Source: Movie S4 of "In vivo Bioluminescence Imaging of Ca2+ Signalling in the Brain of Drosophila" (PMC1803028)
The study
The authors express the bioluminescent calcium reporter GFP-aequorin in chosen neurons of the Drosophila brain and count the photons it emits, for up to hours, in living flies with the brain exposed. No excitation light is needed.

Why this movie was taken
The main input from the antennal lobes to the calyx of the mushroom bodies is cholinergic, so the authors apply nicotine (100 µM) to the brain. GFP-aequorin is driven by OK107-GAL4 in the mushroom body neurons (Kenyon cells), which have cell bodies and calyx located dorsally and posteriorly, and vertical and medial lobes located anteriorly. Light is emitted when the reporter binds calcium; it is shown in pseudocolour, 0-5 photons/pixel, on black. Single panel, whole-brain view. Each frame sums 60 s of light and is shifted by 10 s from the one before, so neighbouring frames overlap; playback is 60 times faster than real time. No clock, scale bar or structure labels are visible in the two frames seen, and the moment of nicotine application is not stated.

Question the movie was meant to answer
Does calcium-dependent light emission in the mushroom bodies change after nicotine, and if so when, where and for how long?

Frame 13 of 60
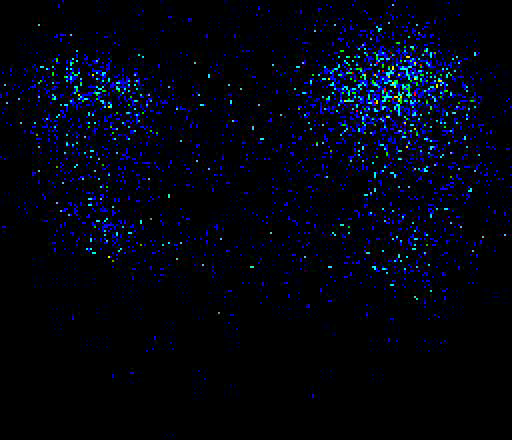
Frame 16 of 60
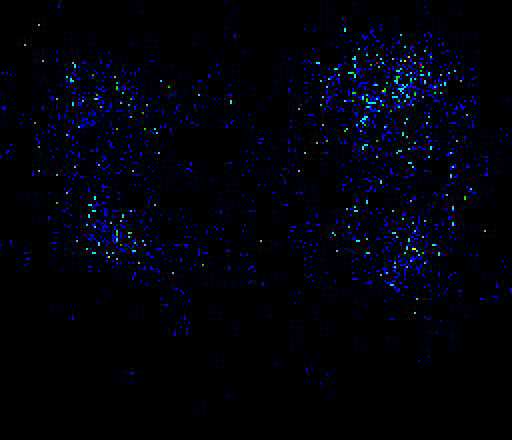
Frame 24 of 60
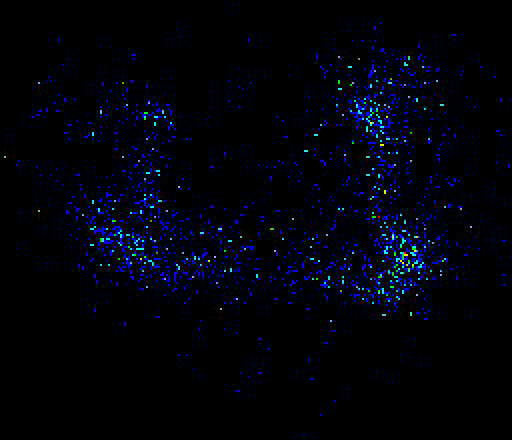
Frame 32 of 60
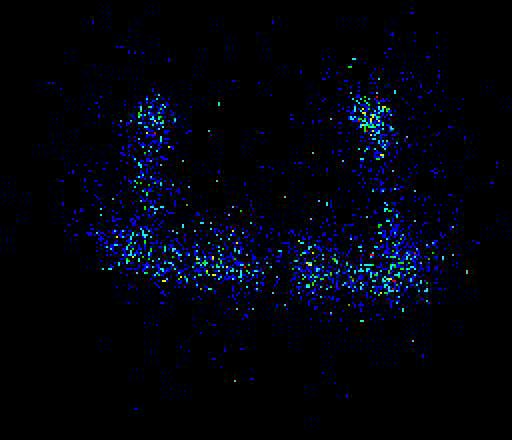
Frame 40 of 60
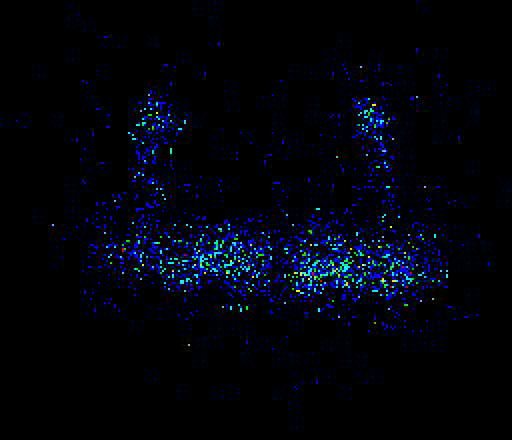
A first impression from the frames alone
Lobe calcium appears at discrete foci, including the axon tips, before the intervening stretches fill. Seen: in the stronger hemisphere a small patch at the site of the later vertical lobe tip is visible by about frames 16-20, together with the junction, while the column between them stays sparse. The shaft fills by frames 22-25 but is again dimmer than the tip in frames 30-36. In about frames 28-36 the medial lobe likewise shows one dense patch near the midline and another at the junction, with less light between, which fills by frames 38-44. Inference: this does not look like a single wave moving outward from the peduncle. Known: dopaminergic and output neurons divide the lobes into compartments. Nicotine could excite modulatory neurons, so calcium may be recruited compartment by compartment. Greater axon density or favourable depth at the tips could produce the same patches.

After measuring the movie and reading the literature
Bright axon spots, but tips not first
In this one fly the bright spots at the ends and bend of the memory-centre axons are real, but in neither brain half does the vertical tip measurably light before its own shaft; one of two other flies does show a clear tip-first rise.

After nicotine, Kenyon cell lobes show a slow second calcium rise. The first reader saw it begin as separate spots, including axon tips, with the stretches between filling later, and suggested recruitment compartment by compartment. The decisive tests, normalising to reporter and silencing dopaminergic neurons, cannot be run on these files. Timing can be tested, and it goes against the claim.

The spots are seen. By frames 17-19 a right tip patch and a junction patch are distinct. At frame 30 the medial midline patch exceeds the stretch beside it on the right (1.68±0.25) but not on the left (0.71±0.08).

A vertical tip lead is shown in 0 of 2 hemispheres. Half-rise comes at the junction (frames 18 right, 17 left), then shaft (21, 23), tip (21, 26) and medial end (31, 31). The left tip lags; the right ties, and a lead of up to about 20 s is not excluded. Other shaft windows agree. Between frames 24 and 36 the tip roughly doubles relative to the shaft on both sides, the opposite of a shaft filling late. One noisy right-hand value at frame 18 (7.5±2.9) leans the other way.

Why spots, then? GFP images show bulbs at tip and junction and a thin shaft, and KCl, which depolarises all parts, brings up similar spots in 2 of 2 KCl responses. Brighter places cross visibility sooner (inference). Abundance cannot change ratios, so timing differences are also needed; the paper reports an alpha'/beta', gamma, alpha/beta sequence, but I did not identify axon classes in S4. KCl onset also leans towards the tip, so exposure may contribute. TTX had no effect, which weakens but does not exclude dopaminergic recruitment, because TTX-resistant transmission onto those terminals exists.

One fly disagrees. In S5B the alpha tip rises 55-80 s before its shaft, in 15 of 15 window and background choices, and early and late images mixed together do not reproduce the tip. In S5A tip and shaft rise together. Tip-first is therefore 1 of 3 flies, with another axon subset or tip exposure still possible, and the junction lights before the shaft, so it is no simple tip-to-base wave.

The nearest paper is the source itself, which plots the spots (Fig 3A, 3E) without discussing them; Fig S1 shows only the setup. A later study with the same reporter did not quantify the vertical lobe. Verdict: real patches, probably largely anatomical, within a published sequence; tip-first is not shown in this movie. Only S5B merits following, with alpha/beta-restricted drivers, more flies and a saturating discharge.

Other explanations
1. Compartment-by-compartment recruitment through dopaminergic or output neurons (about 10% for S4). For: compartments exist (PMC4273437); dopaminergic neurons are excited through nicotinic receptors (PMC5425253). Against: no tip lead in 2 of 2 hemispheres; KCl makes similar patches; TTX left the response unchanged (Fig 4A), though TTX-resistant transmission onto dopaminergic terminals is known, so TTX does not exclude it. Not directly tested.
2. A single continuous front from the junction (about 10%). For: junction first, medial end last on both sides. Against: on the right the end and middle rise together.
3. Drug access or surface exposure at the tip (about 10%). For: tip-leaning onset under KCl in S1 and S7; drugs arrive by perfusion (Fig S1). Against: no tip lead in the S4 delayed response.
4. Early dorsal patch is residual calyx light: mostly rejected from frame 18, as it stays at the later tip position; before frame 17 the two cannot be separated.
5. Saturation or display artefact: red pixels are negligible from frame 13; rejected.

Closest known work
PMC1803028 (source, opened) is nearest: same data, sequence of lobes reported, foci plotted. Left over: tip-versus-shaft timing, not described there.
PMC4596083 (opened, passages): same reporter and nicotine; response moves from calyx/cell bodies to lobes; vertical lobe not quantified, sublobes not separated.
PMC5425253 (opened, passages): Kenyon cells excite dopaminergic terminals through nicotinic receptors, TTX-resistant; a possible route, not this pattern.
PMC4273437 (opened, passages): compartment anatomy, no activity.
PMC7541083 (opened, passages): APL activity is spatially local, with tip and stalk distinguished; a different neuron.
PMC8956283 (opened, passages): compartment gradient of learning-induced plasticity along gamma axons.
The search for distal-to-proximal Kenyon axon calcium listed no match.

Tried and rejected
Kymographs without flank subtraction misled near the calyx; flank-subtracted boxes were used instead. The medial profile in S1 in a check failed (background strip overlapped the lobe) and was replaced in a check. Zero-base half-rise in S5A is swamped for junction and medial end by the preceding gamma phase; for tip and shaft both bases give a tie or a slightly later tip. Kymograph pictures in a check were badly scaled, so numbers were used. GFP could not be registered to the movie because figures are not available to scripts.

